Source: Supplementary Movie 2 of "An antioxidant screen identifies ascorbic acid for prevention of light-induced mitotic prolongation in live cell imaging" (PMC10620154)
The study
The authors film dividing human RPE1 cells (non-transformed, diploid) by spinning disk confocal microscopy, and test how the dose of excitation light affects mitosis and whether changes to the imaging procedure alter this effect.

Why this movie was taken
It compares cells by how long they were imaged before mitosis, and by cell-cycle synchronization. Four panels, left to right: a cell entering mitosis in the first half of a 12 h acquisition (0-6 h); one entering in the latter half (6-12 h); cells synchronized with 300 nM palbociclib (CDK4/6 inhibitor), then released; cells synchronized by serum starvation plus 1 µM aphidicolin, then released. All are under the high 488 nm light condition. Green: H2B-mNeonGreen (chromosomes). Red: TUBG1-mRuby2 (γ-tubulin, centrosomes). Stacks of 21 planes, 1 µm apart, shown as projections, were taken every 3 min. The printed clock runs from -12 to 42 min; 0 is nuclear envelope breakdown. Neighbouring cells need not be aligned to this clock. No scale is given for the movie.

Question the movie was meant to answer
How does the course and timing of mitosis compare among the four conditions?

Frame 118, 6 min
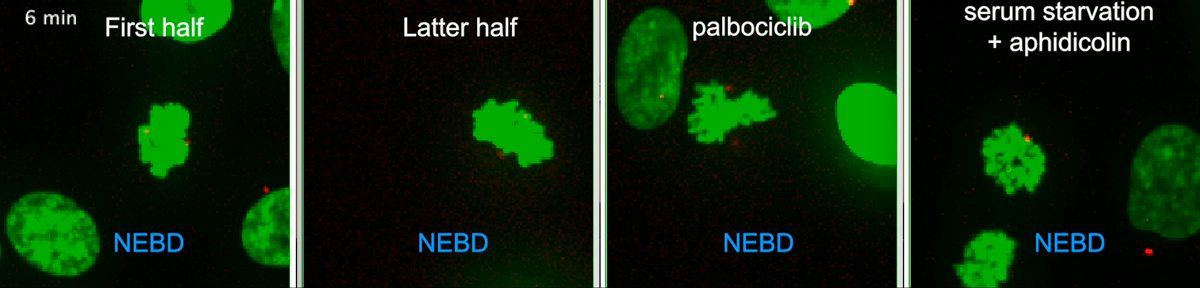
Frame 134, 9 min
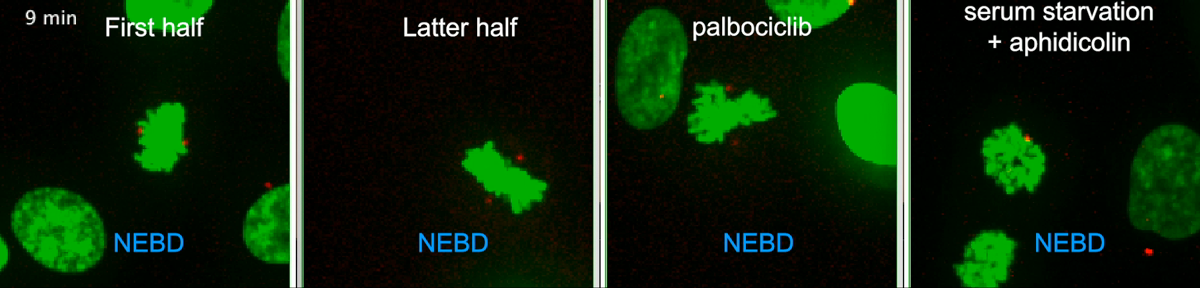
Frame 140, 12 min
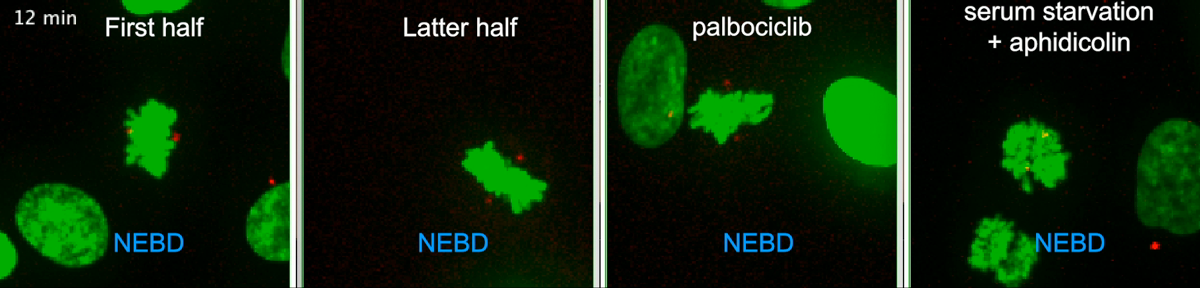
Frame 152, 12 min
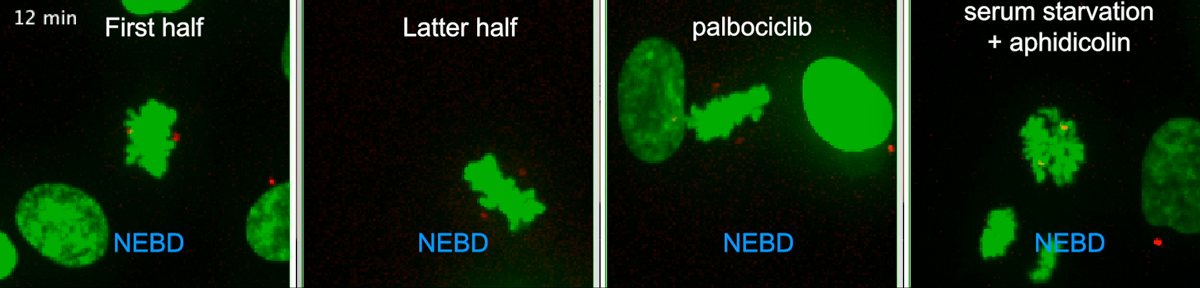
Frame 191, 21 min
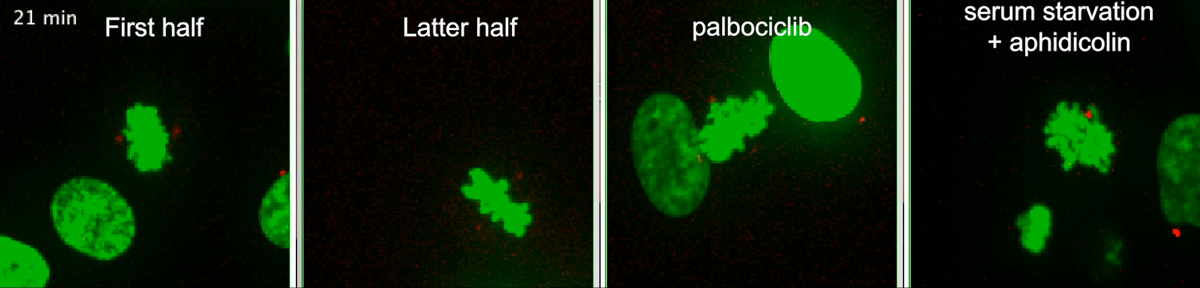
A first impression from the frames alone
Two equally late cells appear to be held up at different steps. Both cells part their sisters late (about 33 and 36 min) but by different routes. The latter-half cell has a band between opposed poles by 9-12 min, then keeps a band-like array for over 20 min. The starvation/aphidicolin cell stays a ring or rounded, gapped mass until about 27 min, forms a plate around 30 min and parts its sisters one interval later. Late congression followed by prompt checkpoint silencing would differ mechanistically from early congression followed by slow final attachment or slow silencing. If repeated, total mitotic duration would hide two kinds of damage: light exposure acting late, and the arrest protocol acting on spindle assembly. Spindle tilt could make the second cell look less congressed than it was.

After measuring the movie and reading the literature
Two late divisions look different, partly from tilt
Two strongly lit cells that part their chromosomes equally late do look different on the way there, but one spindle may have pointed toward the camera for part of the time, and the two looks do not sort by treatment among the eight cells compared, so the movies do not show two kinds of damage.

No three-dimensional stack, kinetochore marker or checkpoint inhibitor is available, and each condition has one followed cell, so cause and mechanism are untested.

What is seen: the latter-half cell is an elongated band by 12 min (aspect ratio 2.4) until about 27-30 min. The starvation/aphidicolin cell is a ring or rounded mass (1.1-1.5) until 24 min, a plate at 30 min (2.0), and visibly parted at 33 min. The printed label at 36 min follows the authors' rule of complete separation. The contrast survives threshold changes, although the latter-half panel is more clipped.

The step at which each cell is held is much less certain. In the aphidicolin cell the projected pole distance grows from 31 to about 60 px. If spindle length was constant, its axis was tilted about 42-62 degrees until 15 min, and a full plate would look at least as round as the mass seen to 18 min. The model is imperfect: it overpredicts at 9-12 min. At 21-27 min the mass is thicker than predicted for a 58-61 px spindle, suggesting real incomplete alignment, but at 65 px this excess almost disappears. Elongation rather than rotation cannot be excluded.

The routes do not sort by treatment. Of six unsynchronised light-stressed cells in four movies, five show the elongated band no more than about 7 min before parting, or never; the latter-half cell is the exception. Movie 3 high alone repeats the exact aphidicolin pattern, plate at 21 min and parting at 24. Of two synchronised cells, palbociclib has an early band. These counts describe projected shape: Movie 1 high still has aspect ratio 1.11 one interval before parting.

Population data in the paper place the average light delay before alignment: 11.5 to 18.3 min, with total 20.2 to 26.8 min. Alignment time also rises with imaging time in a 30-second series. There a visible band precedes the authors' alignment call by minutes, so the ragged latter-half band may not be fully aligned.

Against my reading, that band lasts 21-24 min, whereas two early-band cells (low light; ascorbic acid) part after 12 min. A true metaphase delay in that one cell, as known after DNA damage, remains plausible.

The source paper does not plot alignment time for its synchronised cells, so that split stays open. The shape difference is real; the two-damage reading is unsupported.

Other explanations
1. Two distinct delays, light late and arrest protocol early (about 5%). For: 1 of 1 latter-half and 1 of 1 aphidicolin cell fit. Against: 5 of 6 unsynchronised light-stressed cells have a late or absent band, and the palbociclib cell (synchronised) has an early one; population means put the light delay before alignment.

2. Pure projection artefact: full plate by 12 min in the aphidicolin cell (about 10%). For: tilt accounts for roundness to 18 min, and at 65 px length nearly to 27 min. Against: at 58-61 px the mass is too thick at 21-27 min; the model fits poorly at 9-12 min; arms lie beyond the upper pole at 15-18 min, though tilt could also do that.

3. Slow spindle elongation in the aphidicolin cell rather than rotation (about 10%). For: steady rise in pole distance. Against: two poles already separate before breakdown (31-38 px). A projection cannot decide.

4. A true metaphase-to-anaphase delay in the latter-half cell (about 25%; overlaps the best explanation, since it may be variation in one cell). For: 21-24 min band against 12 min in 2 of 2 comparison cells; DNA breaks are known to do this. Against: ragged, clipped band; alignment not shown.

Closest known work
Nearest: PMC10620154 (source; opened). Same cells, light and arrest protocols; it already shows light delays alignment and total mitosis, that imaging time lengthens both (alignment in the 30-s series), and that synchronisation adds delay. Left as new: only the split into before-plate and after-plate time for the Fig 2 groups, which these movies cannot establish.
PMC6687892 (passages opened): aphidicolin in RPE1 gives transient multipolar spindles and premature centriole disengagement with median mitotic timing changed by no more than 3 min. Same drug and cells; different dose schedule, no high-light test.
PMC12713331 (passages opened; commentary): DNA breaks in human mitotic cells delay anaphase through the spindle checkpoint. Same kind of delay as rival 4; different damage.
PMC9101661, PMC5832872, PMC10541884: not opened, search openings only; background.
In checks no paper was found that compares the two intervals between light exposure and synchronisation.

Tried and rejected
Threshold artefact: rejected for 60-150; at 165 the aphidicolin mask breaks up. Unequal clipping: present, weakens 'compact band' but not elongation. Route specific to synchronisation: rejected on the counts above. My first version said the latter-half long band had no second example; the palbociclib cell (AR 1.92 at 12 min, parted at 27 min) is a partial one, though its mask merges with a neighbour at 15 and 21 min.
Unreliable values not relied on: latter-half poles at 24 and 27-33 min (near noise), Movie 1 low poles (stray spots), Movie 1 high poles at 12 min, Movie 4 at 4.5 min (mask broken by text; label overlaps the cell until about 14.5 min, so its early AR is approximate). Scale only read by eye from Fig 2f, hence three spindle lengths.

